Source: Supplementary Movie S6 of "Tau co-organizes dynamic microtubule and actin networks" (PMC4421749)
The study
The authors use purified proteins, without cells, to test whether and how the neuronal microtubule-associated protein tau acts on microtubules and actin filaments assembling in the same chamber.

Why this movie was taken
It compares recombinant human tau proteins with different numbers of the C-terminal repeat motifs, known as tubulin-binding sites. Four labelled panels: 3R-tau (top left), 2R-tau (top right), 1R-tau (bottom left), 0R-tau (bottom right), with three, two, one or no repeats. Green is tubulin (bovine brain, ATTO-488); red is actin (rabbit muscle, Alexa-568). Both polymerise from soluble subunits. Actin is 0.4 µM throughout; tubulin is 15, 20, 21.5 and 21.5 µM respectively, at a tubulin:tau ratio of about 7:1, adjusted so that both polymers start assembling at roughly the same time. Dual-colour TIRF microscopy at 32 °C, which shows only what lies near the glass. The printed clock (min:s from start of acquisition) runs from 00:00 to 17:20, about 10 s per movie frame. Scale bar 10 µm.

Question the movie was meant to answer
Does the number of tau repeats affect how growing microtubules and actin filaments are arranged relative to each other?

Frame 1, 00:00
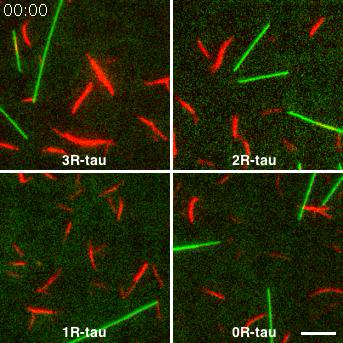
Purified tubulin and actin are assembling side by side with tau, with no cell, motors or other crosslinkers to arrange them. Tubulin dimers add to the ends of stiff, hollow microtubules, while actin monomers build thinner, more flexible filaments. In neurons, tau's repeats bind the microtubule lattice and promote assembly; other work shows that tau can also bind and bundle actin. The test is whether one tau molecule can engage both polymers, so that a growing microtubule and actin align, and how many repeats this takes. Since tubulin, and with it tau, is higher in the low-repeat chambers, growth speeds cannot be compared directly.

Assembly has already begun in all four chambers. A few long, straight microtubules lie among many short actin structures. With 3R-tau, several actin structures are thick, bright and tapered, probably small bundles of filaments that tau has already gathered; 1R-tau actin is mostly thinner, though brighter pieces occur in every chamber. The two networks are still largely separate and point in many directions. Actin signal overlaps part of one microtubule with 3R-tau and one with 2R-tau, possibly early co-alignment, but a single frame cannot distinguish binding from chance overlap. With 0R-tau, actin touches or crosses microtubules at an angle.

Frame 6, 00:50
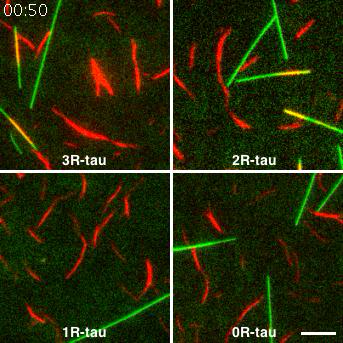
Tau with two or three repeats is now holding actin along microtubules, most likely by binding both polymers. With 3R-tau, actin settles along the lower-left microtubule over 20 to 30 s, stays there, and ends with a bundle continuing in line beyond its tip. With 2R-tau, actin caught by 00:10 stays on the distal part of a microtubule that grows about 6 µm. Such persistence argues against chance crossing. The initial overlaps were less secure: the 3R one fades and returns, and the 2R one is replaced by overlap at the microtubule's other end, through sliding or exchange.

Actin bundles also join each other. Two 3R-tau bundles meet and their angle narrows, probably as tau crosslinks zipper them together.

With 1R- and 0R-tau, microtubules elongate and actin filaments lengthen, but actin only drifts past or crosses at angles. Assembly therefore continues without stable co-alignment, although few microtubules are in view.

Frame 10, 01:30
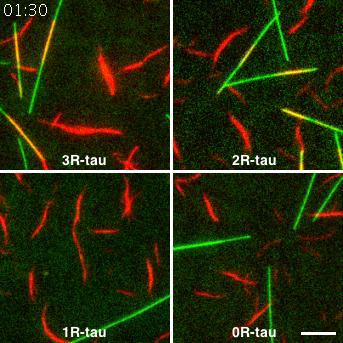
Tau with two or three repeats is recruiting more actin onto microtubules and keeping it there, which strengthens the case for crosslinking. With 3R-tau, an actin bundle that touched the long microtubule at 00:50 is probably the one lying along it by 01:00; one contact may let further tau links zip the bundle flat, and it stays. The lower-left microtubule now reaches about 4 µm farther along the actin that lay ahead of its tip, so the bundle may be guiding growth. With 2R-tau, another microtubule gains actin by 01:20, while both older overlaps persist.

Actin also bundles with itself: the forked 3R-tau bundle closes into one within 10 s. With 1R-tau, filaments meeting in a Y become one long structure by 01:10, by annealing or overlap, so weak microtubule alignment need not mean no actin association.

With 0R-tau, microtubules grow past actin that crosses at angles, and one crossing filament leaves. Neither low-repeat chamber shows stable co-alignment.

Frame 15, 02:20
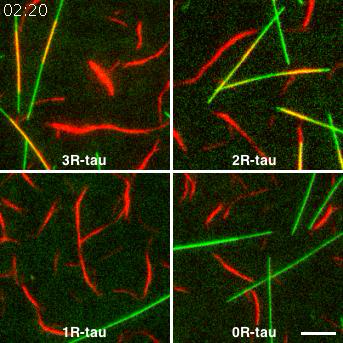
Tau with two or three repeats keeps loading actin onto microtubules, and the bound actin stays put while the microtubule ends keep growing, as expected of a lattice-bound crosslink. With 3R-tau, the left-hand microtubule carries clearly more actin and its tip extends about 5 µm, leaving a bare end beyond the actin; actin guidance is therefore not required for growth. With 2R-tau, actin spreads along the slanted microtubule within 10 s and later faintly along its neighbour, although a thick bundle nearby stays separate, so binding still depends on contact.

Actin also joins actin in every chamber: 3R and 2R bundles link into longer ones, and with 1R-tau a filament docks on the long one and bridges it to another bundle. Even 0R actin merges end to end, which may be annealing rather than tau.

The long 0R microtubule that appears within one frame must have landed from solution. It merely crosses actin; another actin piece swings nearly parallel beside a microtubule, without clear overlap.

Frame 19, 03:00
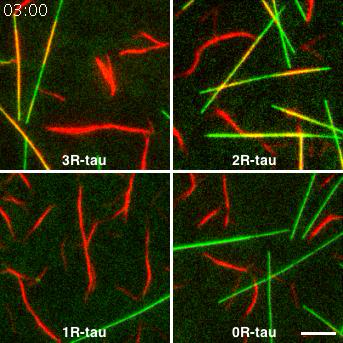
Tau with two or three repeats is still adding actin to microtubules, and some complexes probably form before they reach the glass. With 2R-tau, a microtubule tip appears at 02:50; by 03:00 roughly 40 µm of microtubule lies there, already carrying actin along its middle. That is far too fast for growth, so it landed from solution, and its actin was either bound already or captured within 10 s. Below it, another microtubule lengthens along actin that lay ahead of its tip, again consistent with guidance. With 3R-tau, actin now covers most of the left microtubule's formerly bare end, by spreading, sliding or fresh capture.

Actin–actin links are looser. A 3R bundle touches the thick one and lets go within 10 s, while two others stay joined at an angle. The middle of the 1R bridge dims by about half at 02:40 without vanishing, so it may have lifted from the glass rather than broken, and its arm swings closer to the long filament.

With 0R-tau, microtubules keep growing without stable co-alignment; the actin that lay beside one has bent away. A newly landed microtubule shows only a small overlap with actin.

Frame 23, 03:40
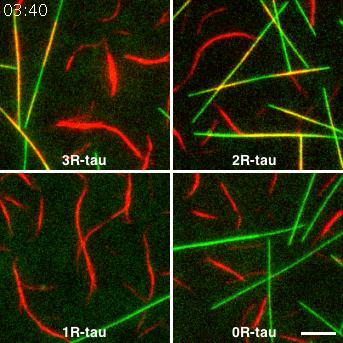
Tau with two or three repeats is now mostly keeping links it has already made while the microtubules grow through them. With 2R-tau, several microtubules add about 3 to 5 µm at one end while their other end barely moves, probably fast plus-end growth, and the actin bound farther back stays put. Contact does not always become alignment: the thick curved 2R bundle keeps its end on the slanted microtubule while its far part swings, probably because bending a stiff bundle flat costs more than a few tau links repay.

With 3R-tau, the forked bundle closes within 10 s. The joint between the two large bundles shifts along one of them as the other bends, so actin–actin links hold yet can slide or rebind.

With 1R-tau, the dimmed middle of the bridge brightens partly while both attachments hold, as expected of a filament that had bowed away from the glass and is returning; the microtubule remains bare. With 0R-tau, microtubules grow by up to about 4 µm, one crossing another, while actin keeps reorienting without stable alignment.

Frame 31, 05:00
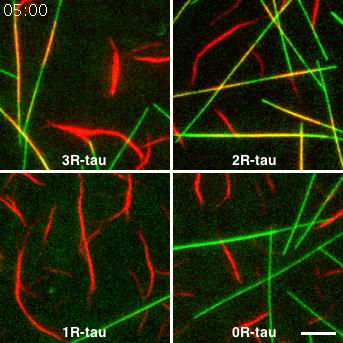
With 3R-tau, actin bundling now seems to lead to microtubule capture. The big bundle picks up thin filaments as side branches by 04:10, and these partly zip together and into it. A microtubule growing up from below reaches a branch at about 04:50, and by 05:00 actin lies along its tip, so tau probably links them once a compliant branch meets the lattice. Another microtubule, about 20 µm long, lands within 10 s but only crosses the bundle.

With 2R-tau, microtubules add roughly 4 to 7 µm while keeping their actin, and one gains actin toward its left end. The thick curved bundle has let go of the slanted microtubule, showing that an end contact without alignment is reversible.

With 1R-tau, actin continues to join and lengthen, but the microtubule stays bare. With 0R-tau, an actin filament swings to touch a microtubule by 04:20 and stays near it without zipping flat. Faint overlap on the right-hand microtubule at 05:00 is too brief to call binding.

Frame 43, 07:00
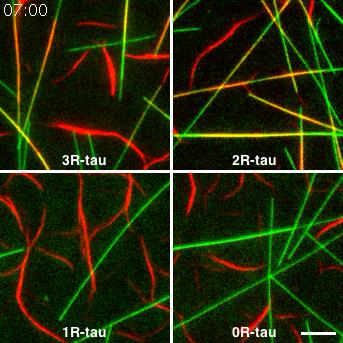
Tau with three repeats is coating more of the microtubule network with actin, and a crossing can mature into alignment. The 3R microtubule that merely crossed the big bundle now carries faint actin along much of its length, and actin continues past its advancing tip. Another arrives at 05:50 already carrying actin and adds about 5 µm as a bare tip.

The branch capture at 05:00 was temporary: by 05:40 the branch has folded into the big bundle and left that microtubule bare. Its tip and a newly arrived neighbour now abut the bundle, which may obstruct them. Actin–actin cohesion probably won over a short microtubule contact.

With 2R-tau, actin extends leftward along the lower horizontal microtubule, while the filament that touched it disappears, having either zipped on or left.

With 1R-tau, several actin filaments gather at a lasting node, yet a newly landed microtubule crosses actin and stays bare. With 0R-tau, microtubules add roughly 3 to 9 µm while actin reorients without stable alignment.

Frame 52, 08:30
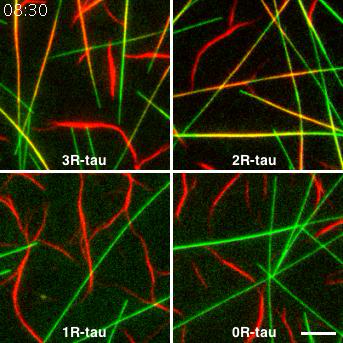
Tau with three repeats is now adding actin-decorated microtubules as whole units: by 07:40 one roughly 30 µm long has appeared within 10 s with actin already along its upper part, probably assembled in solution before landing. Its bare tip then grows 3 to 4 µm, so tau-bound actin does not stop assembly. The two microtubules abutting the big bundle advance only 1 to 2 µm, keeping pace as the bundle shifts, while a nearby free tip adds about 6 µm. This supports obstruction, though it is not general: another tip crosses a separate actin bundle.

With 2R-tau, two microtubules meet and now form one nearly continuous line, while their existing actin stays put; an actin branch that had been coming and going on the curved bundle stays attached from 07:10.

With 1R-tau, filaments join into a longer network, yet microtubules grow 4 to 8 µm, one straight through the node, and stay bare. With 0R-tau, microtubules converge on a crossing, while actin pivots nearby or lies alongside without stable overlap.

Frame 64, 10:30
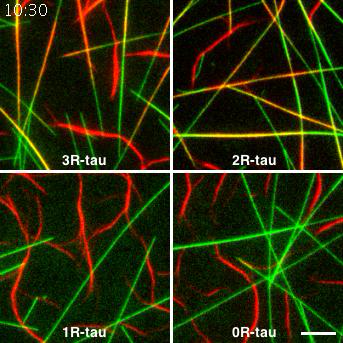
With 3R-tau, the big actin bundle has proved only a temporary obstacle. The two microtubules abutting it cross by 09:30 and end about 4 µm beyond, as the bundle also bends back past them. Another microtubule grows down to it, then through it. Actin spreads along the right-hand slanted microtubule, and the nearly horizontal one is now coated to its left end, which lies about 3 µm farther back, by shrinkage or sliding.

With 2R-tau, a short curved microtubule appears beside the curved bundle by 09:50 and lengthens along it, consistent with actin guiding and probably bending it. At the top, an actin branch now coincides with a microtubule, and another actin-decorated microtubule appears at lower left.

With 1R-tau, one microtubule grows about 20 µm in two minutes, crossing actin yet staying bare, so ample contact does not ensure alignment. With 0R-tau, two actin filaments become one long structure, by annealing or overlap, across a microtubule. Actin overlaps one microtubule tip at 10:30, too recently to call binding.

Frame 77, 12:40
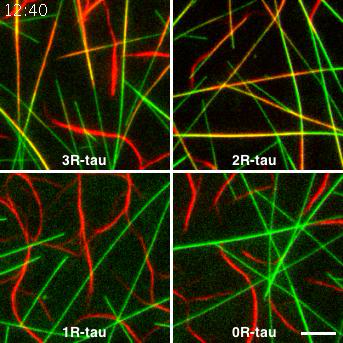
With 2R-tau, the growing microtubule now appears to reshape the actin bundle that first ran beside it. As it lengthens along the curved bundle, most of the overlapping actin snaps straight onto it between 11:30 and 11:50, while the bundle's lower end still curves away. Microtubules are far stiffer than actin filaments, so once tau links them at a few points the actin probably zips down and takes the microtubule's shape. Actin may thus guide a young tip, then be straightened by it.

With 3R-tau, a second microtubule lands alongside the actin-coated central steep one at 11:10 and lengthens along it; the actin there brightens and reaches about 2 µm farther. One microtubule that passed the big bundle grows another 10 µm or so. From 11:20 it carries faint actin along the 5 µm nearest the bundle while its newer part stays bare, so a crossing can lead to partial capture.

With 1R-tau, microtubules add up to about 15 µm, still without aligned actin. With 0R-tau, the tip overlap at 10:30 is lost by 10:50 as the microtubule grows on, about 7 µm in all. Another actin piece swings close to a microtubule and away again without zipping on, as expected for unlinked neighbours.

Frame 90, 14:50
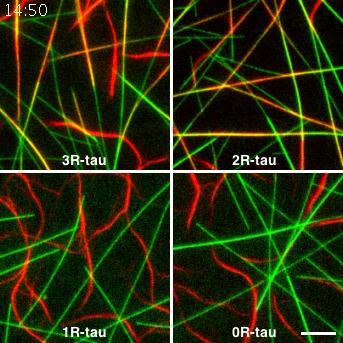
With 3R-tau, a microtubule that had crossed the big actin bundle becomes coated along most of its length above the bundle within 10 s at 13:30, and keeps that actin through 14:50; the bundle also bends along its oblique path below. Capture is therefore sudden and lasting, as expected if the first few tau contacts let a filament zip down along the lattice. Its neighbour grows about 11 µm upward. It keeps faint actin near the bundle, but its new length stays bare, so capture remains a matter of contact and chance.

With 2R-tau, the microtubule that straightened the curved bundle lengthens about 5 µm beneath the bundle's far end, so their overlap grows because the microtubule extends along actin already there. Several newer microtubules nearby lengthen bare.

With 1R-tau, a microtubule growing about 18 µm starts to bend near 13:20, still about 3 µm from an actin bundle, as it passes thin filaments that fan out from it. It touches the bundle at about 14:10, overlaps it for only 2 to 3 µm and emerges on the far side by 14:50. Steric deflection or a weak, brief link could bend it; other 1R microtubules cross actin bare.

With 0R-tau, actin lies along about 5 µm of a microtubule from 13:40 and is coming off by 14:30. Another arc keeps touching two microtubules without zipping flat, so proximity alone can persist.

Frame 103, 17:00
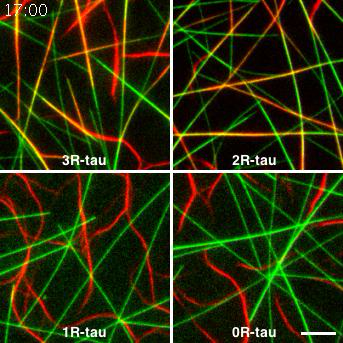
Tau with three repeats now lets a microtubule reshape the big actin bundle, as 2R-tau did earlier. The bundle's free left end still curves away at 16:20; by 16:40 it has swung straight onto a microtubule and it stays there, probably by zippering against the stiffer polymer. A new actin piece also holds against the coated lower-left microtubule. Links can also fail: the neighbouring microtubule that had carried faint actin near the bundle is bare there by 15:40. Yet another microtubule grows about 8 µm past a thick actin bundle and stays bare.

With 2R-tau, existing actin stays bound while microtubules lengthen.

The 1R microtubule that touched actin by 14:50 now simply crosses it at a shallow angle on its way upward. This favours deflection or very weak linkage over stable crosslinking. At lower left, another 1R microtubule overlaps actin for 3 to 5 µm from about 15:50. It stays straight and grazes a curved bundle, and the two part ahead of the overlap, so weak linkage is possible but not required.

With 0R-tau, a flexible filament repeatedly overlaps part of a microtubule, by up to about 9 µm between 15:30 and 16:50, while still shifting. Even a long brief alignment does not by itself prove a tau link.

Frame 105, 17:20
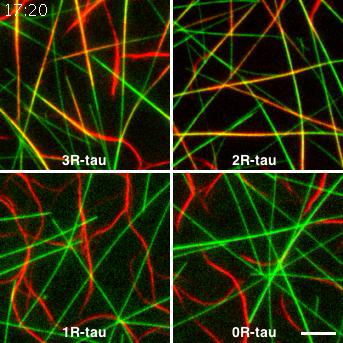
With 3R- and 2R-tau, actin remains locked onto the microtubules through the last 20 s while bare tips grow about 2 µm beyond or between the coated stretches. The big 3R bundle's left end also stays straight against its microtubule, supporting zippering rather than a passing contact.

With 0R-tau, the flexible filament that overlapped a microtubule at 17:00 has mostly arched off it by 17:20, toward a neighbouring actin filament. Other actin now overlaps a microtubule near the top, too briefly to call binding; contact without retention fits thermal motion.

With 1R-tau, a microtubule about 10 µm long appears within 10 s, so it probably landed, and it carries no actin. The lower-left overlap persists at 4 to 5 µm, but the microtubule is straight and the bundle curves away ahead of it, so a grazing crossing explains it as well as weak linkage does.

Overall, actin lies along about half of the microtubule length with two or three repeats, and along only a few per cent with one or none, although microtubules and actin assemble in all four chambers. Two repeats thus seem sufficient for robust linkage here, probably by strengthening tau's hold on both polymers; in other work a single repeat binds actin filaments but cannot crosslink them (PMC5719408). The different tubulin and tau concentrations prevent a strict comparison of strength.

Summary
Tubulin and actin assemble in all four chambers, so the difference between chambers lies in what tau does with the polymers. With 3R- and 2R-tau, actin settles on microtubules within the first minute and mostly stays while tips grow on (00:10–02:20). This is best explained by tau holding both lattices. Actin-coated microtubules also land ready-made (3R by 07:40; possibly 2R at 03:00), suggesting that linkage occurs in solution too. Contact often matures into alignment: a 3R microtubule that merely crossed the big bundle at 05:00 carries actin by 07:00, and another is coated within 10 s at 13:30. A few links fail: one faint 3R coat lasts from 11:20 to about 15:10. Stiff microtubules also straighten actin bundles within about 20 s (2R 11:30–11:50; 3R 16:20–16:40).

With 1R-tau, actin joins into a branched network while microtubules grow through it largely bare; the one lasting overlap, 3 to 5 µm from 15:50, may be a grazing contact. With 0R-tau, actin swings on and off microtubules, as expected of unlinked, thermally moving neighbours. Tau's proline-rich region can bundle actin without the repeats (PMC2784441), so actin may join actin even where microtubule linkage fails.

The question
Yes: repeat number affects arrangement, with the clearest change between one and two repeats. At 02:20, 07:00, 12:40 and 17:20, actin lies along roughly half of the microtubule length with 3R and 2R, often in runs longer than 10 µm, whereas 1R and 0R microtubules mostly cross it and share only a few per cent of their length. The movie answers this clearly for these fields, but only partly in general. It shows one field per protein, tubulin and tau differ between chambers, and no tau-free chamber is shown; in the paper's companion movie of the two polymers without fascin, apparently also without tau, under 1% of microtubule length carries aligned actin. Higher tubulin and tau did not rescue alignment in the low-repeat chambers, so too little tau is an unlikely explanation. Whether 3R exceeds 2R, or 1R exceeds 0R, remains unsettled. Direct bridging by tau is inferred, not seen.

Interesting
1. Microtubules seem to reshape actin. A 2R microtubule first curves along a bundle (09:50), then the bundle snaps straight onto it, so stiffness may set the shared shape. Fairly sure of the sequence, less of the cause. Test: measure curvature against overlap length, varying bundle thickness and tau.

2. Many late microtubules stay bare in 3R and 2R while early ones remain coated (12:40–17:20). Actin off the microtubules falls several-fold with 2R, so early microtubules may have used up the supply; with 3R more remains, so limited tau or chance contact could also explain it. Moderately sure of the pattern, unsure of the cause. Test: add actin or tau late, and label tau.

3. A thick 3R bundle apparently holds up two microtubule tips until 09:30, while coated actin elsewhere does not stop growth. Actin might block or guide depending on thickness and angle. Tentative, with few events. Test: track many tips meeting bundles of known size, with and without tau.

